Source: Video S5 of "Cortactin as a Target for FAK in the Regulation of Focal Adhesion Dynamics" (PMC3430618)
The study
The authors use FAK-null mouse embryo fibroblasts stably re-expressing GFP-tagged focal adhesion kinase (FAK), normal or mutated, to study how FAK and the actin-binding protein cortactin act in focal adhesions (integrin-based sites of cell attachment) and cell movement.

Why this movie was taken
It is the cortactin siRNA condition of a knockdown series that also includes a scrambled siRNA control (Video S3) and p130Cas siRNA (Video S4). The cells express wild-type GFP-FAK (green), which marks focal adhesions. A fluorescent transfection marker (siGLO) was added with the siRNA but is not shown. At 48 h after transfection, cells were plated on fibronectin-coated glass, serum starved, then given growth medium with 50 ng/ml EGF. Single panel, spinning disc confocal, 60X, one image every 2 min for 1 h (30 frames). No clock or scale bar is visible in the frames.

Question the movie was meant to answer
How do GFP-FAK-marked focal adhesions behave over time in cells treated with cortactin siRNA, and does this differ from control cells?

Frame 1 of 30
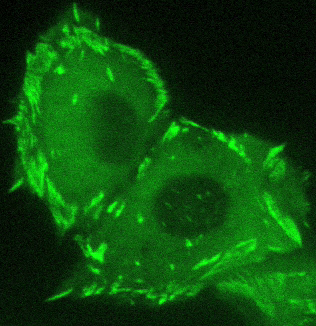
These fibroblasts grip fibronectin through integrins, which cluster at the ventral membrane and recruit talin, paxillin and FAK into focal adhesions that couple the matrix to contractile actin bundles. To migrate, a cell must keep assembling small adhesions under its advancing edge, mature some under tension, and dismantle old ones. In other work, FAK-Src signalling promotes adhesion turnover (PMC2270904), and cortactin links F-actin to FAK at adhesions (PMC3245448). Its role in lamellipodia is disputed: knockdown shortened protrusions in some cells and prolonged them in others (PMC2973953). Depleting cortactin during EGF stimulation tests whether adhesion turnover depends on it.

Two whole cells and part of a third are well spread and firmly attached. GFP-FAK is concentrated in large, elongated plaques, many merged into an almost continuous belt around the upper cell, with long streaks along the lower cell's margins; this suggests mature adhesions under load. A diffuse cytosolic pool, largely excluded from the nuclei, can supply FAK for exchange. Fine streaks within the lower cell's nuclear shadow are probably ventral adhesions beneath the nucleus. Neither whole cell shows an obvious single front, although the lower cell has a thin, faintly labelled margin beyond its adhesions on its outer side. Large plaques could reflect slow disassembly or simply strong spreading; one frame cannot distinguish these, nor does it show knockdown efficiency.

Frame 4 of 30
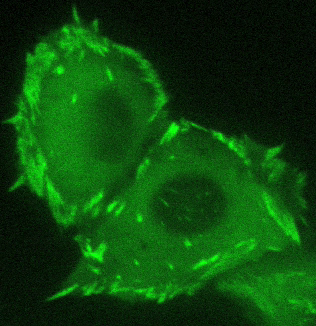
Over these 6 minutes the cells keep nearly all their large adhesions in place while the thin membrane between them gives way. Nearly every major plaque in the upper cell's belt and along the lower cell's margins stays put, with little sliding, so integrin-cytoskeleton links are holding on this timescale; individual GFP-FAK molecules may still be exchanging.

The lower cell's outer lamella grows fainter and its edge sinks inward between attachment points, leaving adhesion-tipped points. The upper cell's apical veil likewise recedes around its spikes. Contractility outpacing branched-actin protrusion would produce this, and weak lamellipodial persistence would fit cortactin loss, but ordinary ruffling and retraction could look the same.

FAK loss begins in the same outer region. The long outer-lamella plaque and its neighbours lose about a fifth to a quarter of their FAK signal, while the triangular plaque near the opposite corner and the one at the vertex beside the upper cell barely change; a slight loss of focus may add to the dimming but cannot explain that difference. Meanwhile small adhesions near the outermost edge become more distinct, probably through FAK recruitment or growth under tension. Turnover is therefore not abolished, and six minutes is too short to call it slow.

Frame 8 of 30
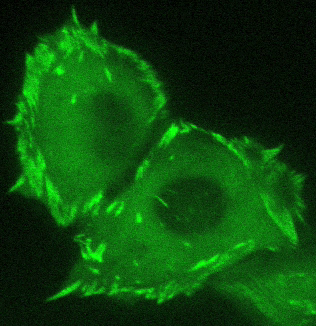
The cells now remodel small adhesions while most of their large anchors hold. In the lower cell's outer lamella, the broad, diffuse plaque behind the edge fades, while adhesions at the outermost rim become sharper and more FAK-rich and small ones appear farther along the same margin. Losing inner sites while reinforcing outer ones is ordinary turnover, so both assembly and disassembly still work here, although no sustained advance follows.

Under the same cell, several small ventral adhesions dim, yet one streak at the nuclear border brightens and lengthens. The long adhesion at its pointed corner also extends inward, probably recruiting FAK along the actin bundle pulling on it.

The upper cell's belt barely changes over these 8 minutes, although a faint veil spreads beside one lower spike, so protrusion is not abolished. Size and load may explain why large plaques outlast small ones; a cortactin effect cannot be separated from this without the control.

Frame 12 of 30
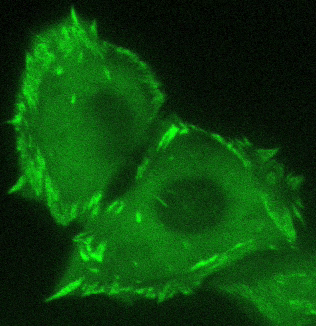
The lower cell now shifts its edge activity: its outer lamella keeps pulling back while the margin between its pointed corner and the triangular plaque spreads outward. In the outer lamella, membrane sinks between attachment points, and the outermost spike and the tip of the long plaque shift slightly inward. Contractile actin is probably dragging them, with either the integrin-matrix bonds or the actin linkage slipping. One small rim adhesion stays distinct as a narrow streak, so retraction does not clear every site. On the spreading side, the long corner adhesion grows inward and thickens by about a quarter, consistent with continued reinforcement under load.

The thin membrane between the two cells also withdraws, opening a dark gap beside the lower cell's border plaque. Beneath the lower cell, small ventral spots fade and the nuclear-border streak dims, so its earlier strengthening was not sustained.

The upper cell's belt keeps its FAK relative to its cytosol, which dims slightly. Its opposite rim does not: it loses roughly a quarter beyond that dimming, so bleaching or focus alone cannot explain it and FAK is probably leaving those sites. A faint veil at the apical shoulder suggests weak local protrusion. Long-lived plaques fit slow turnover, but cortactin dependence still needs the control.

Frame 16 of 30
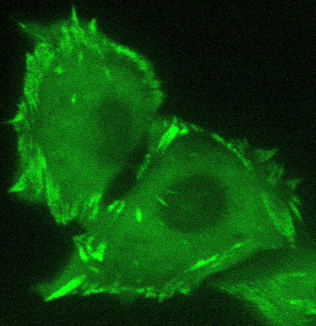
The cells now switch some quiet margins to protrusion while still holding most old anchors. At the upper cell's apical shoulder, the faint veil seen earlier pushes out and withdraws around a narrow spike that emerges within about 4 minutes and carries a FAK-rich spot near its tip, probably a new adhesion on an actin-bundle-supported extension. At the lower cell's pointed corner, a thin lamella spreads late past the long adhesion as that adhesion thickens by another third. Beside the vertex, a second faint veil from the lower cell reaches toward its neighbour, although the rest of the gap between the cells keeps widening as thin membrane withdraws. Branched actin probably drives these veils, through residual cortactin or without it.

Along the upper cell's rim facing away from its belt, small adhesions brighten and merge into a thicker band. The rest of the cell does not brighten to match, favouring local FAK recruitment over a focus change.

The lower cell's outer lamella stays retracted, and its spike adhesions fade or creep inward. Adhesion assembly is clearly active; the belt's persistence still leaves slow disassembly possible.

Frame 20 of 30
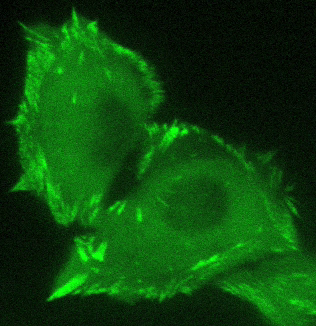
The cells test new ground and keep only some of it. At the lower cell's corner, the thin lamella that had spread past the long adhesion is gone within about 2 minutes. The concave margin beside it then withdraws and spreads again within the next few minutes, whereas the adhesion itself holds and broadens inward. These protrusions probably collapse before new adhesions can anchor them, and a veil beside the upper cell's lower spike withdraws similarly. Short-lived lamellipodia would fit cortactin loss, but other fibroblasts also ruffle and retract.

Elsewhere protrusion is consolidated. Where the lower cell's veil approached its neighbour, discrete FAK-rich spots now line the edge, and a faint adhesion bordering the gap thickens into a plaque in the last 2 minutes. At the upper cell's apical shoulder, elongated adhesions develop behind the spike, probably maturing along actin bundles.

The lower cell's outer lamella resumes retracting, losing about a sixth of its area, and its spike adhesions and the inner part of the long plaque lose more FAK. A short streak re-forms at the neighbouring corner, where an earlier one had faded. Small and peripheral sites therefore turn over, but the upper cell's belt still persists after about 38 minutes.

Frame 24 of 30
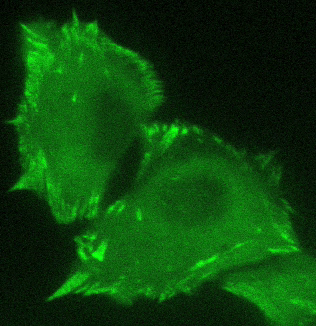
The lower cell now withdraws the margin beside its pointed corner and begins unloading FAK from the long adhesion there. That adhesion loses nearly a fifth of its signal yet keeps its tip and broad outline, while the bright triangular plaque nearby stays strong, which argues against bleaching alone. FAK is probably leaving faster than it is recruited while integrins still hold, perhaps an early step of disassembly or a drop in tension, although loss of the overlying lamella's cytosolic FAK may add to the dimming.

On the lower margin, a FAK-rich flare appears at about 42 minutes and is gone 2 minutes later, probably a brief ruffle that did not become a lasting adhesion. The plaque bordering the gap thins to a narrow streak with spots, so its thickening was brief.

In the outer lamella, the farthest spike adhesion disappears, the triangular one stops fading, and the streak at the neighbouring corner lengthens and brightens, so disassembly and assembly run side by side. At the upper cell's apical shoulder, membrane fills in beside the spike and the adhesions behind it gain FAK.

Adhesions can therefore remodel within minutes, but much of the upper cell's belt remains after about 46 minutes. Whether that persistence is abnormal still needs the control.

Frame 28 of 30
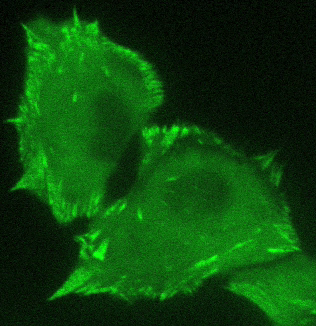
The upper cell's belt, which has been slowly losing FAK, now visibly breaks up at one end. Near the apical corner its broad plaque thins and splits into narrower streaks, while the adhesions along the opposite rim become a thicker FAK-rich band. This opposite behaviour within one cell favours local exchange and turnover over bleaching or focus. The corner tip stays put and a faint veil persists beside the apical spike, so weak protrusion continues without advance.

In the lower cell, the streak bordering the gap blurs and loses FAK, while the spots at its upper end brighten and the paired adhesions at the other end lengthen, probably along loaded actin bundles. A ventral streak brightens at the nuclear border, and the nucleus itself shifts away from the lower margin, probably pulled or pushed by the cytoskeleton. The lower margin loses a small lobe.

The long corner adhesion holds its outline, its FAK fluctuating without a steady fall, so the unloading has not progressed to disassembly. The outer-lamella spike adhesions regain FAK as narrow streaks, so an adhesion that has lost FAK can be reinforced again. After about 54 minutes the cells rearrange large adhesions without migrating; cortactin's role still needs the control.

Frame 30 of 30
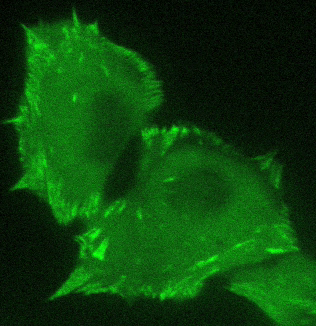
The cells end the hour still probing and withdrawing their edges from largely fixed anchors. In the last 2 minutes FAK-labelled streaks fill a lobe that has been pushing out on the lower cell's lower margin, farther along than the one lost earlier. This is probably a branched-actin protrusion; it may be adhering, but overlapping cytoplasm could add to the signal, and a similar flare nearby at 42 minutes lasted only one frame. The upper cell's apical veil collapses in the same 2 minutes, leaving a flatter edge between its spikes, while its side spike lengthens slightly.

The small ventral adhesion near the gap shrinks and the blurred streak bordering the gap is almost gone, so FAK loss continues there. The upper cell's FAK-rich rim also thins, so its thickening was not lasting. The corner adhesion loses about another fifth of its FAK, while the triangular plaque holds.

Over this hour, small adhesions turn over and many large ones outlast repeated, short-lived protrusion, with no net migration. In the scrambled-control movie, by contrast, the cell travels most of its own diameter behind an anchored lamellipodium. That fits impaired turnover after cortactin loss, but one control cell cannot establish it without more cells and verified knockdown.

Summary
Fibroblasts grip fibronectin through integrins and recruit FAK into adhesions that anchor contractile actin. To migrate, they must build adhesions under new protrusions and dismantle old ones. These cells stayed put for the hour and remodelled unevenly. The lower cell's outer lamella retracted from the start until about 46 min, losing roughly two-fifths of its area, and its long plaque faded from the first minutes to remnants. From about 16 min thin membrane between the two cells withdrew and a gap opened. Meanwhile the lower cell's pointed corner spread and its long adhesion more than doubled its FAK by 30 to 36 min, but lamellae there came and went within minutes and its margin sank back by about 42 min. The upper cell extended an apical spike by about 26 min, behind which adhesions matured, and FAK-rich spots lined the lower cell's edge near its neighbour. The corner adhesion then lost FAK but kept its outline, and the upper cell's belt thinned and partly fragmented. The lower cell's nucleus shifted about a third of its diameter although the cell did not travel. Protrusions probably depend on branched actin and contraction on myosin, but neither was imaged.

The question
GFP-FAK adhesions here are long-lived but not frozen. The belt's layout, the triangular plaque and the corner adhesion remain recognisable from frame 1 to frame 30, and about 40 to 60% of the adhesion area present at the start (depending on how adhesions are outlined) is still occupied by adhesions at the end. Small adhesions form, grow and fade throughout, and some large sites lose FAK (the outer-lamella plaque, parts of the belt), so turnover is not blocked.

The control movies behave differently. In the scrambled siRNA movie the cell travels about 80% of its diameter behind a broad lamellipodium whose new adhesions mature in place, and at most 16% of its starting adhesion area persists; in the untransfected wild-type movie the figure is below 10%. The p130Cas siRNA movie is intermediate, at about 14 to 31%. These low values are near what chance overlap would give. The difference fits slower turnover and failed protrusion after cortactin loss. It does not prove it: each movie shows only one or two main cells, the control cell is isolated and already polarised whereas these touch neighbours, and knockdown is not shown in the frames. Adhesion assembly and disassembly rates across many cells, with verified knockdown and rescue, are still needed.

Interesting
1. The lower cell's corner adhesion loses about a quarter of its FAK between 36 and 46 min and more by 58 min, yet keeps its shape. FAK may leave before integrins release, or tension may drop; the margin withdraws at the same time, so some of the fall may be lost overlying cytoplasm. I am moderately sure of the FAK loss and unsure of its cause. Co-imaging paxillin or integrin with a tension sensor, plus FRAP, would test this.

2. Much of the upper cell's rim facing away from its belt, especially nearest the lower cell, changes from a nearly continuous band along the edge (frame 1) to short streaks pointing inward (frames 24 and 30). Arc-like actin bundles may have given way to radial ones. I am fairly sure of the pattern but guessing the mechanism. Live F-actin imaging with myosin or formin inhibition would test it.

3. As the long outer-lamella plaque fades, a streak at the neighbouring corner that had itself faded by about 30 min re-forms, brightens and persists (frames 18 to 30). Load may shift between anchors, and a cleared site may be reused. My confidence is low, because this is one coincidence. Traction force microscopy, or laser cutting of actin bundles attached to one adhesion, would test it.

